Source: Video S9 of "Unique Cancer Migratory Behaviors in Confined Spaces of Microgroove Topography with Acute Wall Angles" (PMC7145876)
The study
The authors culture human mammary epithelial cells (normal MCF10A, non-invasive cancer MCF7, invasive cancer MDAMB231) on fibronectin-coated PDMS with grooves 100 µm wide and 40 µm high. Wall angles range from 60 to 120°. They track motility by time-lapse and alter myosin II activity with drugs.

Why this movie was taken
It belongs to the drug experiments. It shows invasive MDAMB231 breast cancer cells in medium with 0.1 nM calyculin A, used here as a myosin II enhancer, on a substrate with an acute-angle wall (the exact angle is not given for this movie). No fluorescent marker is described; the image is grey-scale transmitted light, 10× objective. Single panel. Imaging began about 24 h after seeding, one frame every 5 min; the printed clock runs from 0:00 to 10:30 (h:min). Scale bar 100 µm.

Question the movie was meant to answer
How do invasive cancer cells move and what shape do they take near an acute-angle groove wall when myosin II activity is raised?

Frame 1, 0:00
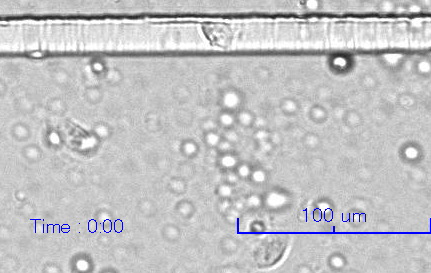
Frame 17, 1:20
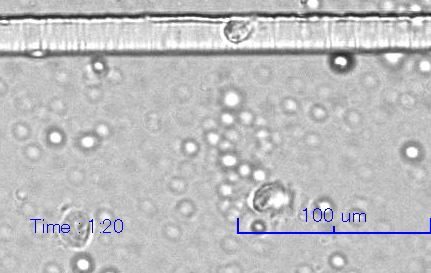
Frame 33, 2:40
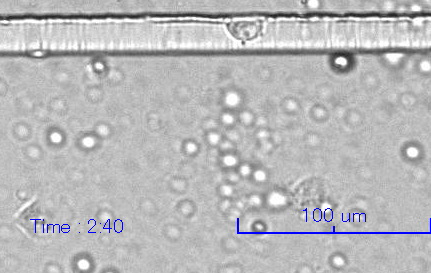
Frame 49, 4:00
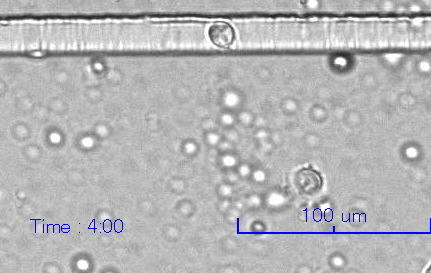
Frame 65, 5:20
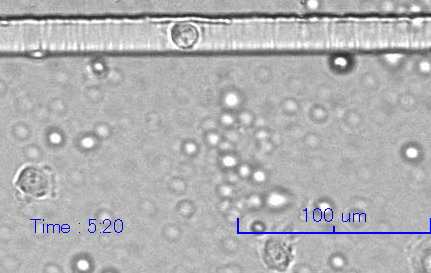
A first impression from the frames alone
The wall cell's shuttling zone coincides with a local ledge-like irregularity on the upper edge. A thin second line runs just inside the upper edge for about 40 µm. It is there at 0:00 and still there at 10:30 after the cell has left, so it belongs to the substrate rather than the cell. In the sampled frames the wall cell stays within about 70 µm overlapping this line. It works mostly near one end early (0:00-2:40) and near or past the other end later (from about 5:40), and rarely goes far beyond either end. Cells are known to be guided or held by small topographic features. My inference is that this lip could act as a local trap, so the lost persistence attributed to polarity flipping or calyculin A may be partly a site effect. The notes do not mention the line.

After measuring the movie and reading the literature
Groove flaw beside shuttling cell: no trapping shown
A 41 µm flaw in a plastic groove lies beside one shuttling cancer cell, but the cell crosses both its ends 22 times and turns at places that slide along the wall, so the flaw does not fence it in, although a weak pull cannot be ruled out from one cell.

One cancer cell under an overhanging groove wall shuttles for ten hours beside a thin doubled line. Does that flaw hold it there? The decisive test, many treated cells on flawed and clean walls, cannot be run: there is one such movie and one such cell.

The line is real. It runs about 41 µm, is present in the first frame and stays after the cell leaves. Compared with Fig. 1, it sits at the inner corner where wall meets floor. What it is made of cannot be seen.

I tracked the cell in every frame until it left and checked the track by eye. It ranged over 80 µm and overlapped the line in 83% of frames, working first near the right end and later near or past the left. The reader's description is nearly right.

The ends do not fence it in. Its centre crossed them 22 times. Of 36 turns, 14 fell within 10 µm of the matching end, 19 wholly inside the line and 9 clearly beyond. Moving outward off the line it reversed in 14 of 29 steps, against 35 of 80 on the line (P=0.42). The zone slid steadily left (r=-0.80). A simulated hard trap looks quite different. Shuffling the cell's own legs reproduces its overlap and span.

Some results point the other way. A memoryless cell would stay beside the line this much in only 1% of runs, so something makes the legs alternate. A soft trap that acts once the body passes an end matches overlap, span and turning score, though it drifts this far in only 0.4% of runs. My test of the leading edge at the ends (4 of 13 reversals) could not have detected that version.

Other movies help only indirectly. In S8, blebbistatin-treated cells passed a shorter, similar segment in three of three passages. In S5, one cell oscillated over 70 µm for over four hours with no isolated flaw visible. It is captioned as normal, and S6 looks like an obtuse wall, so labels may be wrong; I cannot prove it.

The paper already reports such shuttling and its worsening with calyculin A, with runs of roughly 25 µm at 60° (Fig. S3d). The cell's median leg is 19 µm. Shuttling without physical traps is known on uniform lines (PMC8257581), though those zones widen.

I infer that short alternating reversals kept this cell near its starting place, which happened to be beside a flaw. Why it alternates is untested. Nothing measured here counts against the drug result, which rests on Fig. S3.

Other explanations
1) Weak local bias from the flaw, about 18%. For: 83% overlap; soft trap on the centre reproduces score, overlap and span; 14/29 outward against 3/10 inward reversals (P=0.27). Against: drift this strong in 0.4% of such runs; no line effect on reversals (P=0.42). The end-arrival test would not see a centre-acting trap (4/13 or fewer in 45% of runs), so it is not evidence against this version.
2) Footprint memory, about 5%, may coexist. Known in MDCK and Caco2 on lines. Against: predicts a zone widening at both ends; here the right limit retreats.
3) Hard trap at the ends, under 2%: 22 crossings, turn spread and simulation against.
4) Line is a cell product or optical artefact, about 1%: fixed from first to last frame. Burr, gap and residue cannot be told apart.

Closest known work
PMC7145876 (source, opened): same cells, drug and shuttling, attributed to wall angle and myosin II; no site effect considered. PMC8257581 (opened, passages): isolated MDCK and Caco2 cells oscillate on uniform fibronectin lines, reversing at the edge of their own footprint; same back-and-forth without a physical trap, but that zone widens and this one slides. PMC5484713 (opened, keyword search only, no match). PMC3176770 and PMC10709656 (listing only): groove guidance. Six searches found no paper on a corner flaw trapping a cell. Left as new: only the unproved idea that one flaw biases one cell.

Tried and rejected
First tracker failed because focus changes made the edge dominate; not used. Second checked by eye in every frame. Higher turn thresholds leave the end score at 0.33-0.39. A zone moving with the cell's running mean gave strong reversals at its borders, but it is built from the track itself and so is circular; not used. Floor cells were not tracked: identity uncertain. The S5 track is approximate and covers only part of its oscillation.

